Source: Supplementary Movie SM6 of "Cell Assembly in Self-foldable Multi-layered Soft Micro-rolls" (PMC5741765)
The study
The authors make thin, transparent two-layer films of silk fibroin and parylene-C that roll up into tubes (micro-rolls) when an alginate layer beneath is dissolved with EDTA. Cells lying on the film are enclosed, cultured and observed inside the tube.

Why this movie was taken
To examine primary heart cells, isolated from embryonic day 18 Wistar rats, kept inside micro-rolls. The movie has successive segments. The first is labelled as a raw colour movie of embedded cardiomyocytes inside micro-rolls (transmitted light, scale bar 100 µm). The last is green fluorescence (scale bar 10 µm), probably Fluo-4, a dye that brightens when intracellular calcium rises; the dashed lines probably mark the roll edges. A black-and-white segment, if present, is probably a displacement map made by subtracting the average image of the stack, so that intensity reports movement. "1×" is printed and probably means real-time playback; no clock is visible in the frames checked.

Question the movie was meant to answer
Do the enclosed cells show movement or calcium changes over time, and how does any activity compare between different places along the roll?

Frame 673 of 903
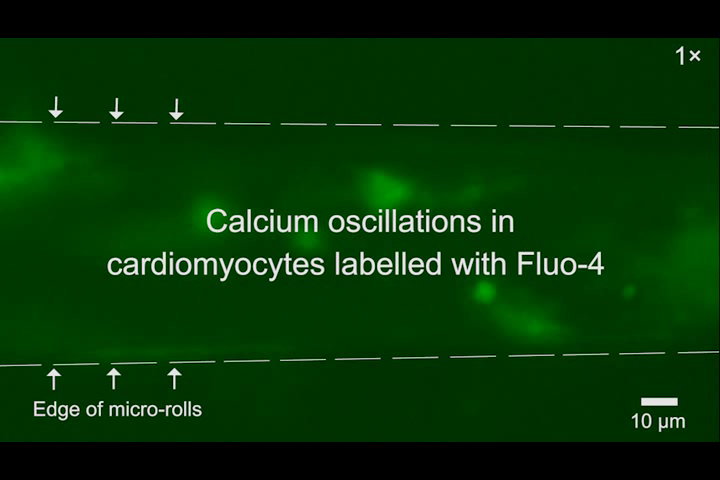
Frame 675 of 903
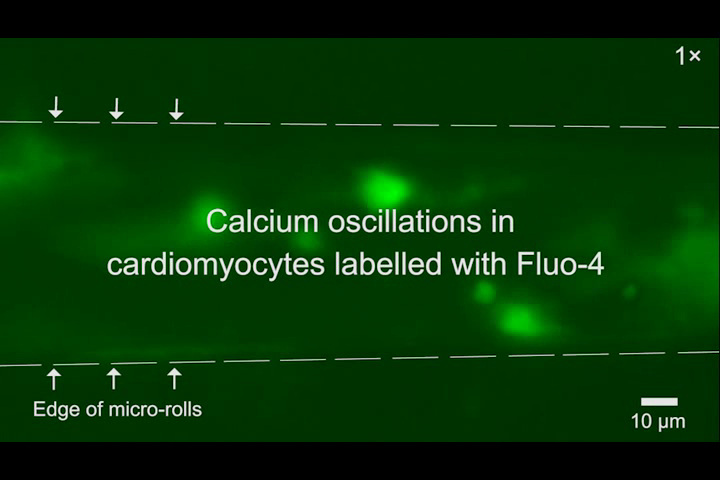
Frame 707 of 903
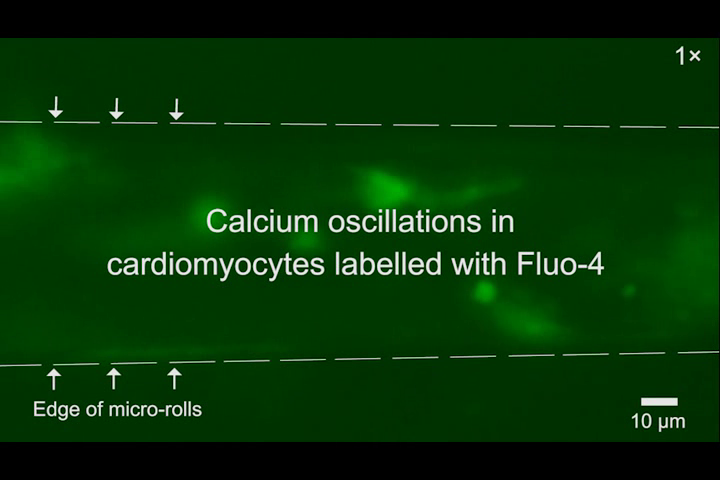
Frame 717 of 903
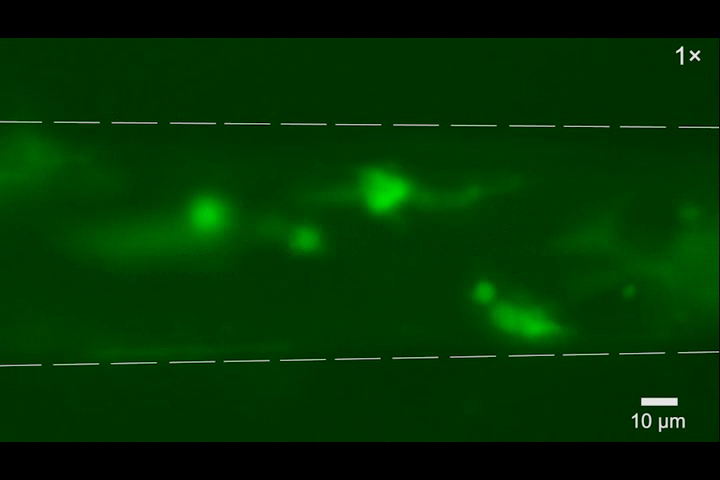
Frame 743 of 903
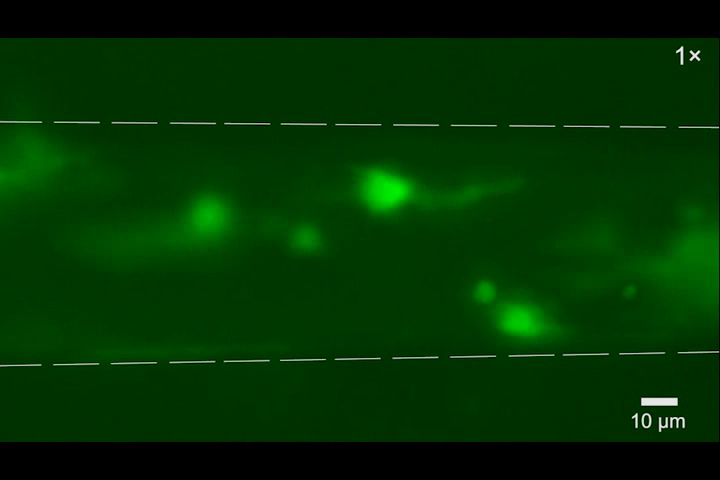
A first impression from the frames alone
End cell leads every calcium release by about a tenth of a second. Its Fluo-4 rises about two to four frames before the triangular cell in all seven releases, and is high at 671, 707, 774 and 809 when the others are low. Over roughly 100 µm this is about a hundred times slower than reported monolayer conduction. Weak coupling, a detour through unseen cells or pacemaker–follower delay could explain it. The triangular and elongated cells, about 50 µm apart, differ by less than a frame, so the delay is concentrated somewhere rather than uniform.

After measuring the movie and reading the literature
One heart-cell patch fires before its neighbours
In one tube of cultured rat heart cells, a blurred patch of tissue raised its calcium about a tenth of a second before the other measured cells on all seven beats seen, for reasons that the movie cannot settle.

What causes the delay was not tested: the movie has no voltage recording, coupling stain, ablation or contraction block. What is seen is a constant order. In one field of one roll, a blurred patch at the left edge brightens before the triangular cell in seven of seven releases, by 2.3 to 4.1 frames, mean 3.2, or about 107 ms. All seven other regions measured are later than it on every beat.

Well-joined heart cells conduct fast; rat monolayers run at 127–151 mm/s, crossing 100 µm in under a millisecond. So a tenth of a second is long. Yet 'slow conduction over 100 µm' goes too far. Timing is flat within the patch, then switches to the late group. I first read this as a step about 2 µm wide. A check showed that half-rise timing of overlapping blurs exaggerates such steps. Fitted as a mixture, early and late signals cross-fade over about 15–20 µm, with no intermediate timing needed. Dim intermediate cells remain possible. The late group is not perfectly simultaneous either: two regions stay within one frame of the triangular cell on all seven beats, others on zero to five.

Artefact is unlikely but not excluded. The patch brightens as a whole and decays slowly, and nearby dots move mainly after the rise. Against this, the patch's brightness centre shifts about 2 pixels at the rise. Sampling adds jitter, not average lag.

The best reading, at about even odds, is one connected tissue with excitation held up at weak contacts or on an unseen path. A source outside the view feeding two branches is a strong rival, since the blurred cells may lie at different depths. The patch is cut by the crop and is not an end of the roll, and leading does not make it the pacemaker.

The bright-field part shows the left end moving about 4 frames after the right in six of six beats, but passive pulling is mixed in. SM7, the only other movie opened, holds neurons.

The paper says calcium 'propagated and was synchronized'. Fig. 4c leaves the early patch unplotted; Fig. S8 concerns displacement. No delay was found in the passages read.

The nearest known result is rat cells newly joined to a monolayer, firing about 10 frames late at 34.6 frames per second. What is new is one unreported instance in a micro-roll.

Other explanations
1. A source outside the view feeds two branches of different length, with no junction between the visible patches. About 33%. For: the patch is cut by the image edge, has flat timing and is blurred. Nothing in the movie excludes it.

2. Mechanical triggering of the later cells by the first contraction. About 7%. For: slight early dot movement. Against: main dot movement comes after the calcium rise of the later cells. No decisive test.

3. Motion or focus mimics the early rise. About 5%. For: about 2 px centroid shift of the patch at the rise. Against: coherent brightening with fast rise and slow decay, and dot movement that follows. The refuting test, a contraction-blocked recording, does not exist here.

4. Sampling, rolling shutter or frame blending. About 2%. Against: simulation adds jitter and no mean lag; the pattern follows cells and not image rows.

5. Independent pacemakers at nearly equal rates. About 3%. Against: no trend in lag over seven beats, though seven is few.

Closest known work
NEAREST: PMC12787915 (opened in passages): Fluo-4 in rat neonatal cardiomyocytes placed on a monolayer; the added cell fires about 10 frames later at 34.6 frames/s (about 0.29 s, my conversion). Same: long, repeatable delay at a weak contact seen by calcium imaging. Differs: paced, hours-old contacts, partial following; here spontaneous, one-to-one, in a roll. Left as new: only this instance, one field of a micro-roll.
PMC12477673 (passages): engineered tissue in rabbit heart, 89 ± 50 ms, attributed to field effects, never 1:1.
PMC3123623 (passages): cardiomyocytes bridged by fibroblasts, 0.7–6 ms with one and 11 ms with two; direct contact below 0.1 ms.
PMC10920281 (passages): neonatal rat monolayers conduct at 127–151 mm/s.
PMC4201087 (passages): review; discontinuous conduction and delayed domains under uncoupling.
PMC10538996 (passages): review; fibroblast inserts carry activation up to 300 µm.
PMC517946 (passages): rat cells synchronise through channels; no delay in the passages read.

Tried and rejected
My own earlier claim that the delay sits at a boundary about 2 µm wide: withdrawn, because half-rise timing of overlapping blurs exaggerates sharpness. My claim that all other cells fall within one frame: narrowed after counting per beat. Flicker and bleaching: background does not follow beats. Beat-to-beat change in lead: not separable from sampling. The automatic nearest-gap figure in a check picked a stray pixel and was discarded. The first bright-field cross-correlation was uninformative because it included the brightening after about frame 265; displacement onsets replaced it. The main file could not be re-decoded at every frame.

